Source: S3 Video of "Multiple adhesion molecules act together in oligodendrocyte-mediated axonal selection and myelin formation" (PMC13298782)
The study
The authors knock out, in different combinations, three adhesion molecules found where myelin meets the axon (Mag and Cadm4 along the internode, Cntn1b at the paranode) and follow oligodendrocytes in the spinal cord of living, anaesthetised zebrafish larvae.

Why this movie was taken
It is one of a set comparing wild type, two double knockouts and a triple knockout. This one is the cntn1b-/- mag-/- double knockout, at 2.5–3.5 days post fertilization. Oligodendrocyte-lineage cells are sparsely labelled with myrf:EGFP-CAAX, a membrane-targeted EGFP; the display appears inverted, so dark means more signal. Single panel, confocal z-stack projection; the paper's lateral views have dorsal up and anterior left. Yellow arrowheads mark places chosen by the authors. One frame every 15 min, printed clock 00:00 to 13:00 h. Scale bar 10 µm.

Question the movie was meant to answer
How do the processes and any myelin sheaths of a labelled oligodendrocyte change over 13 hours when Cntn1b and Mag are both missing?

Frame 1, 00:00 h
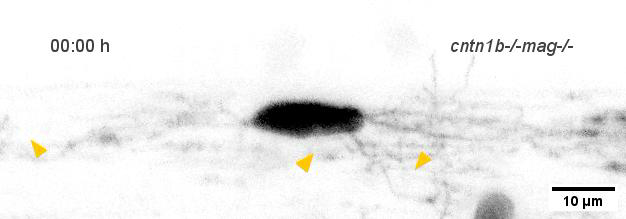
The filmed cell is an oligodendrocyte-lineage cell among the axons of the spinal cord, at an age when such cells are choosing which axons to wrap. Normally a cell at this stage sends out many fine, actin-driven processes that touch axons and mostly retract. Contacts that are stabilised spread along the axon, wrap it and become sheaths, usually within a few hours. Adhesion should help decide which contacts survive and keep the growing membrane on its target. Mag lies in the inner myelin membrane facing the axon along the internode; Contactin-1 belongs to the complex that anchors the sheath edge at the paranode. With both missing and Cadm4 intact, the movie tests whether this cell can still form, extend and hold sheaths.

The cell appears to be in an early, exploratory state. Its soma, about 17 µm long, lies along the tract, and several thin processes leave its posterior end parallel to the presumed, unlabelled axons, with finer branches running ventrally and others crossing the tract. Membrane EGFP shows no convincing smooth, thick-walled segment yet, though faint longitudinal streaks could be nascent sheaths or belong to other cells; another labelled cell lies ventrally. myrf expression suggests commitment to differentiation but does not prove myelination has begun.

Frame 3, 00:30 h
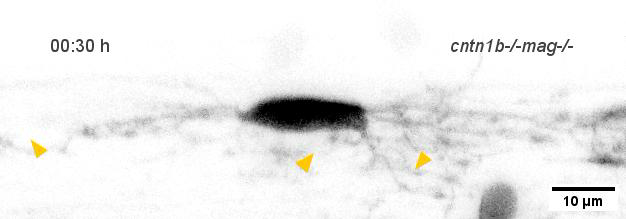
The oligodendrocyte is still sampling its surroundings, and its processes turn over within minutes while the soma stays put. The clearest event is a loss: one of two fine processes reaching dorsally out of the tract, behind the soma, is mostly gone by 00:15 and no longer visible at 00:30, while its neighbour persists but fades. Retraction of roughly 8 µm in this time fits collapse of an actin-based process that found no stable partner; it is normal at this stage, so it cannot be blamed on the missing adhesion molecules.

Processes along the tract last longer. Anteriorly, patchy membrane signal becomes a more continuous, beaded strand joining the tapering soma, about 28 µm long with a thin, ventrally bent tip. The cell may be consolidating membrane along an axon, though process rearrangement is equally possible. Behind the soma, the ventral branch persists but changes shape. No smooth, sheath-like segment is convincing yet.

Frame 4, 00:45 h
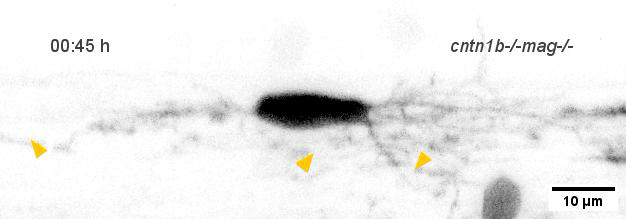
The oligodendrocyte keeps remodelling its processes while its soma holds position, and the two ends now behave differently. Anteriorly, the soma's tapered shoulder becomes blunt, drawing back by no more than about 1 µm once the tissue's own slight posterior drift is allowed for, and the strand ahead of it becomes patchier, joined to the soma by only a faint thread. Membrane and cytoplasm at the process base have probably redistributed, so the consolidation suggested at 00:30 has not held as a smooth segment. The strand's distal part and bent tip remain, which argues against wholesale retraction.

Posteriorly, the ventral branch becomes a straighter, more distinct process, and the fine branches around it rearrange into a denser mesh, consistent with continued axon sampling. The surviving dorsal process, which had seemed to fade, is clearer again with small branches at its base, so it was not retracting. Farther back, a longitudinal strand has become stronger, but it may belong to a neighbouring cell. Nothing yet separates this mutant from normal exploratory behaviour.

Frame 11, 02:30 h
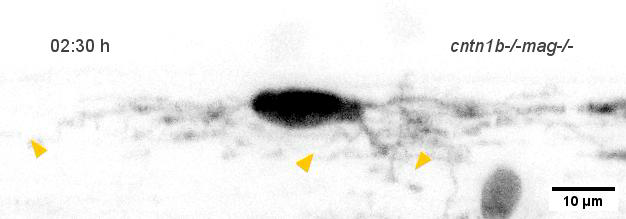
The oligodendrocyte is redistributing membrane among competing contacts, with its processes still extending, branching and collapsing faster than any of them matures. The dorsal process persists to 02:00, then is gone at 02:15 and stays absent, so its longer survival was not stabilisation; whether it had ever engaged an axon cannot be seen, because axons are unlabelled.

The ventral branch behaves differently. It lengthens by 01:00, breaks into a fine mesh around 01:15–01:30, then by 02:30 has a thicker stem with a swollen branch point and thin ventral offshoots, one heading for a small new spot of membrane ventral to the posterior arrowhead. This probably reflects membrane and cytoskeletal delivery to a retained trunk while its tips keep sampling axons.

Anteriorly, transient curled processes appear near the soma at 01:15, and membrane later lies in patches at several dorsoventral levels, consistent with contacts on several axons; the distal strand thins. Behind the soma, patches also build up along the tract, although neighbouring cells may contribute. No segment is smooth and continuous enough to call a sheath, and without wild type this turnover cannot be attributed to losing Cntn1b and Mag.

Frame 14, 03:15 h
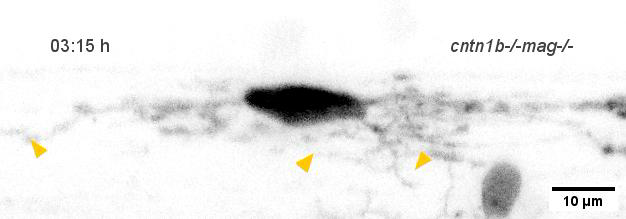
The oligodendrocyte is starting to lay membrane lengthwise along probable axons, but its new contacts are not equally durable. Ventral to the soma, a short longitudinal streak, about 5 µm long, strengthens by 02:45, persists at 03:00 and is almost gone at 03:15. A second streak, near the posterior arrowhead, is still there and at 03:15 runs more distinctly toward the ventral neighbour. Both fit nascent wrapping attempts, one failing and one holding. However, thin membrane spread along an axon would look the same, and their connection to this cell is not fully resolved.

Anteriorly, the distal strand, which had been thinning, now runs continuously through its ventral bend and beyond the arrowhead, so this branch has regrown or refilled rather than withdrawn. The ventral trunk's thick stem and swelling thin into the mesh, weakening the idea of consolidation there, although a hooked offshoot persists. Loss of Cntn1b and Mag has not prevented axon-aligned growth, but whether it impairs retention remains open.

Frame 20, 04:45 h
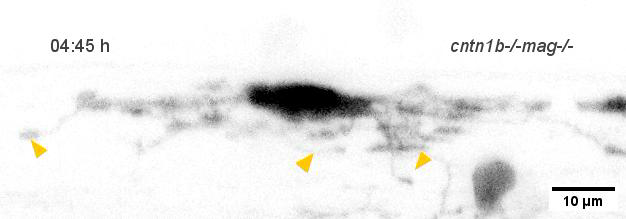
The oligodendrocyte is shifting from open-ended sampling toward short, axon-aligned contacts at its process tips, the arrangement expected when wrapping begins. Posteriorly, the hooked ventral offshoot ends by 03:30 in a longitudinal foot about 3 µm long, which persists to 04:45. Anteriorly, the membrane beyond the arrowhead disappears by 03:45, and the thin process now ends in a similar small thickening. Membrane has probably collected where a tip has engaged an axon, although three-dimensional ensheathment is not resolved.

Other contacts are still being exchanged. The streak extending toward the ventral neighbour strengthens at 03:30 and again near its base at 04:00, then is lost by 04:30, so my earlier reading that it was holding was wrong. Ventral to the soma, short streaks return from about 04:15, suggesting renewed attempts in that territory. Without Cntn1b and Mag, the cell can keep nascent contacts for over an hour, but none has visibly lengthened into a sheath.

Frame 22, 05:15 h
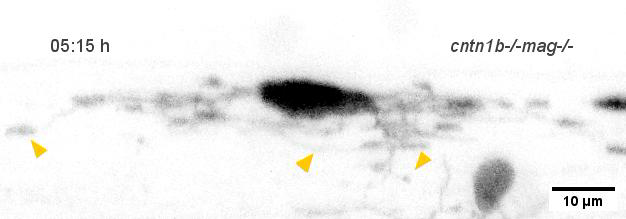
The oligodendrocyte is now sorting its nascent contacts, with one growing along its probable axon while others shrink. The small foot at the anterior tip holds its length to 05:00, then reaches about 2 µm farther anteriorly by 05:15, to roughly 5 µm. This is the first retained contact here to visibly elongate, and it suggests that membrane is being added along an engaged axon, although a spreading tip that has not yet wrapped would look the same.

Posteriorly, the foot on the hooked offshoot shrinks almost to a dot by 05:15. Beside it, a new longitudinal streak about 5 µm long appears at 05:00 and has halved by 05:15. The renewed streaks ventral to the soma also fade to a faint thread. The patchy streak dorsal to the hook persists, so loss is selective. The soma's anterior shoulder withdraws by about 2 µm, leaving a thin process.

Early lengthening can therefore begin without Cntn1b and Mag; whether it lasts is still untested.

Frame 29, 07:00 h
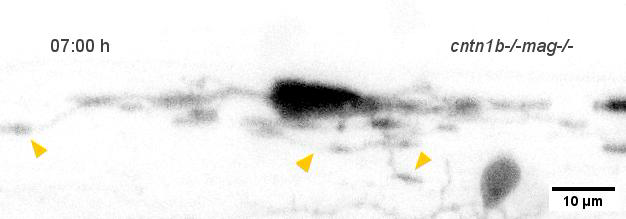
The oligodendrocyte is turning its bushy posterior arbor into fewer, axon-aligned contacts, and these contacts shrink and regrow repeatedly before any commits. The hooked offshoot rebuilds its longitudinal foot by 05:30 and holds it at about 3-4 µm to 07:00, so the shrinkage at 05:15 was not abandonment. The anterior tip's elongation, which I took as growth, reverses by 05:30; the foot then lengthens again to the edge of the field by 06:30 and stays there, so its full length is unknown.

The contact ventral to the soma is now supplied from behind: a thin process runs forward from a streak of the posterior arbor and reaches the arrowhead by 06:30, then draws back to a short, denser streak by 07:00, still linked posteriorly. Extension probably outpaces stabilisation. Meanwhile the soma's anterior end becomes blunt and shifts back by a further 1 µm or so, while the posterior end tapers into a more continuous strand, probably reflecting redistributed membrane and cytoplasm.

Without Cntn1b and Mag, the cell can therefore recover and retain contacts, but sustained sheath growth is still not evident.

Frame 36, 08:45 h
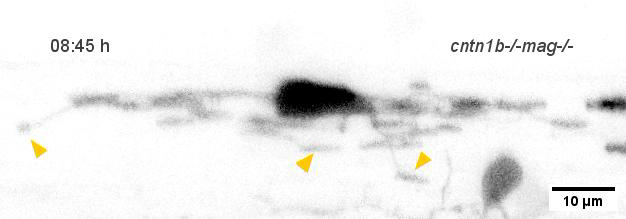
The oligodendrocyte is gaining and exchanging axon-aligned contacts near its soma while losing ground at its most distant tip. The bushy mesh behind the soma resolves into several stacked longitudinal streaks, fed by a short stem dropping from the soma's tapered end. The streak just dorsal to the hook stays at about 9–10 µm, so it is retained rather than growing. The streak above it, about 4–5 µm long at 07:15, joins a fainter neighbour intermittently from 07:45 and is continuous over about 8 µm by 08:45, through either growth or fusion. Anterior to the soma, the lower streak begins to reach forward.

Ventral to the soma, the contact changes supply. Its posterior link breaks at 07:15; by 07:30 a spot of about 2 µm sits at the arrowhead on a thread from the anterodorsal side, and it lengthens to about 6 µm by 08:45. A second process has probably taken over the same axon. In wild-type zebrafish, oligodendrocytes often re-ensheath one axonal site repeatedly (PMC10198724).

The hooked offshoot's foot shrinks at 07:30, stays small to 08:15 and regrows to about 5 µm. The anterior foot holds to 07:45, then contracts to a 2 µm tip on its intact process. Without Cntn1b and Mag, contacts can lengthen for over an hour, but the anterior reversal shows that elongation does not yet secure them.

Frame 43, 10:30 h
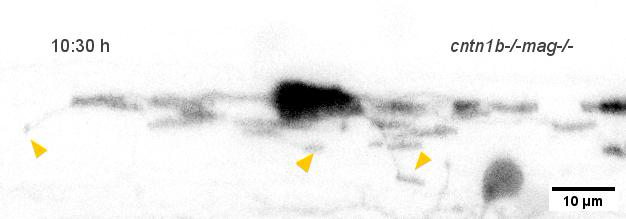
The oligodendrocyte is pruning its smallest contacts while keeping several axon-aligned ones, so retention now differs sharply between branches. Ventral to the soma, the streak holds about 6 µm to 09:45, then collapses within one interval to a dense patch of about 3 µm at 10:00 and is fainter at 10:30. The anterior foot briefly regrows to about 3 µm around 09:15, then shrinks to a dot, although its supply process survives. Membrane at these sites is probably withdrawn, having not become securely engaged. A small dorsal patch behind the soma also disappears.

By contrast, the hooked offshoot's foot stays at about 4–5.5 µm throughout, its steadiest spell so far. The lower streak anterior to the soma, probably from this cell, advances about 2 µm farther to roughly 12 µm by 09:30 and holds, the clearest sustained lengthening in the arbor. The joined streak behind the soma also keeps its 8–9 µm. The 9–10 µm streak below it separates by 10:30 into a roughly 5 µm streak and a small anterior spot: either it was two overlapping contacts, or its anterior end is retracting.

Without Cntn1b and Mag, some contacts remain stable or lengthen while others regress, but normal sheath selection could produce the same mixture.

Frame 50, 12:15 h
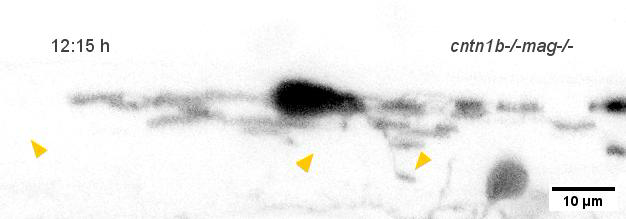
The oligodendrocyte is now eliminating the peripheral contacts it had built, apparently in two steps: the axon-aligned foot shortens to a dot, then the supplying process withdraws. Anteriorly, the last dot fades at 10:45 and the whole process is gone by 11:00, so the survival of that process noted at 10:30 did not preserve the branch. Ventral to the soma, the streak briefly regrows to about 4 µm, contracts to a dot by 11:45, then pulls about 3 µm back toward the soma by 12:15. The thread exposed during this retreat supports its belonging to this cell. The hooked offshoot's steady spell also ends, its foot shortening to about 3 µm.

Thicker streaks along the tract, anterior to and behind the soma, largely persist, so the cell is not collapsing generally. Local detachment followed by cytoskeletal retraction is probable. Loss of Cntn1b and Mag may weaken retention, but wild-type cells also remove some nascent sheaths.

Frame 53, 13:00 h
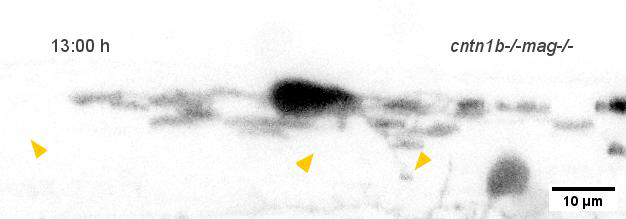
The oligodendrocyte finishes withdrawing one failed contact and is losing another, while its contacts along the main tract hold. Ventral to the soma, the last dot of the retreating process is gone by 12:30 and does not return. The hooked offshoot's foot shortens by about 1 µm to a 2 µm remnant by 13:00, and its supply thread becomes faint. This matches the first step of the earlier losses, probably detachment from the axon, although this foot has recovered from a similar state before.

Streaks anterior to and behind the soma keep their positions and approximate lengths, so loss remains selective.

Over 13 hours without Cntn1b and Mag, the cell turned a bushy arbor into short, axon-aligned segments, mostly about 5–12 µm long and probably early sheaths. Two of the three arrowed contacts disappeared and the third is dwindling, whereas one streak anterior to the soma and one behind it lengthened earlier and have held for hours. Initiation and some growth are therefore possible without both proteins; peripheral retention looks fragile, but attributing that to their loss requires wild-type rates.

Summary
Oligodendrocytes send out many exploratory processes, stabilise a few axonal contacts and spread membrane along them to make sheaths. Adhesion should help decide which contacts survive. Here, without Cntn1b and Mag, the cell first samples broadly: fine processes cross and leave the tract, and one dorsal process is lost by 00:30 and another by 02:15. From about 03:15 the cell turns toward axon-aligned contacts, and by 04:45 process tips end in short longitudinal feet. Between 05:15 and 08:45 these feet lengthen, shrink and regrow, the soma becomes shorter and blunter, and the posterior mesh resolves into stacked streaks, probably early sheaths. One streak behind the soma becomes continuous over about 8 µm by 08:45, and one anterior to the soma lengthens from about 7 to 12 µm between 07:00 and 09:30; both hold to the end. The peripheral contacts fail. The anterior foot shrinks to a dot and its process is gone by 11:00; the ventral contact, about 6 µm long until 09:45, is gone by 12:30; the hooked offshoot's foot is a 2 µm remnant at 13:00. The cell thus loses contacts selectively while keeping its core arbor, probably through local detachment and cytoskeletal retraction.

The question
Partly answered. Without Cntn1b and Mag, this oligodendrocyte converts a bushy arbor (00:00, 02:30) into fewer, axon-aligned segments (08:45, 13:00), so both proteins are dispensable for starting such contacts and for some growth. Retention is uneven: all three arrowed contacts are visible at 08:45, but by 13:00 two are gone and one is dwindling. Surviving segments are mostly about 5–12 µm long, whereas the matching wild-type movie ends with longer ones, including one of about 17 µm. That agrees with the shorter, fewer sheaths reported for cntn1b/mag double mutants (PMC6805957), but compares only one cell with one cell. Loss alone is not abnormal: the wild-type cell also loses its arrowed contact, and wild-type zebrafish oligodendrocytes normally lose 80–90% of nascent ensheathments (PMC10198724). Wrapping is not resolved, and neighbouring cells may contribute some streaks. Whether losses exceed normal pruning, or reflect both genes rather than one, needs counts across many cells and genotypes.

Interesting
1. Contacts fail in steps: the foot shortens to a dot, then its process withdraws (anterior 10:30–11:00, ventral 11:45–12:30). The wild-type movie shows the same order, its foot a dot by 11:15–12:00 and its thread withdrawn by 12:15, so this is probably the normal retraction route rather than a mutant one. The order is fairly certain, the mechanism a guess. Imaging F-actin and microtubule reporters with the membrane label would test it.

2. Sites are lost and re-contacted before their fate is settled. The hooked offshoot's foot recovers after 05:15 and again after 08:15, and the ventral contact loses its posterior link at 07:15, then regrows from 07:30 on a thread from the anterodorsal side. This resembles wild-type repeated ensheathment (PMC10198724), where different processes can serve one site; that the axon is the same here is likely but unseen. Local calcium transients occur in nascent zebrafish sheaths (PMC10767123) and could set the cycle, which is speculative. Labelled axons with membrane-targeted GCaMP would test both ideas.

3. Contacts on long, thin processes fail, while most near the soma persist and two lengthen, although a third there shortens from about 10 to 6 µm after 10:00. Membrane supply, axon identity or remaining Cadm4 could favour the central ones. Confidence is low, because the arrowheads select particular sites. Labelling axons and measuring survival against distance and calibre, with and without Cadm4, would separate these.

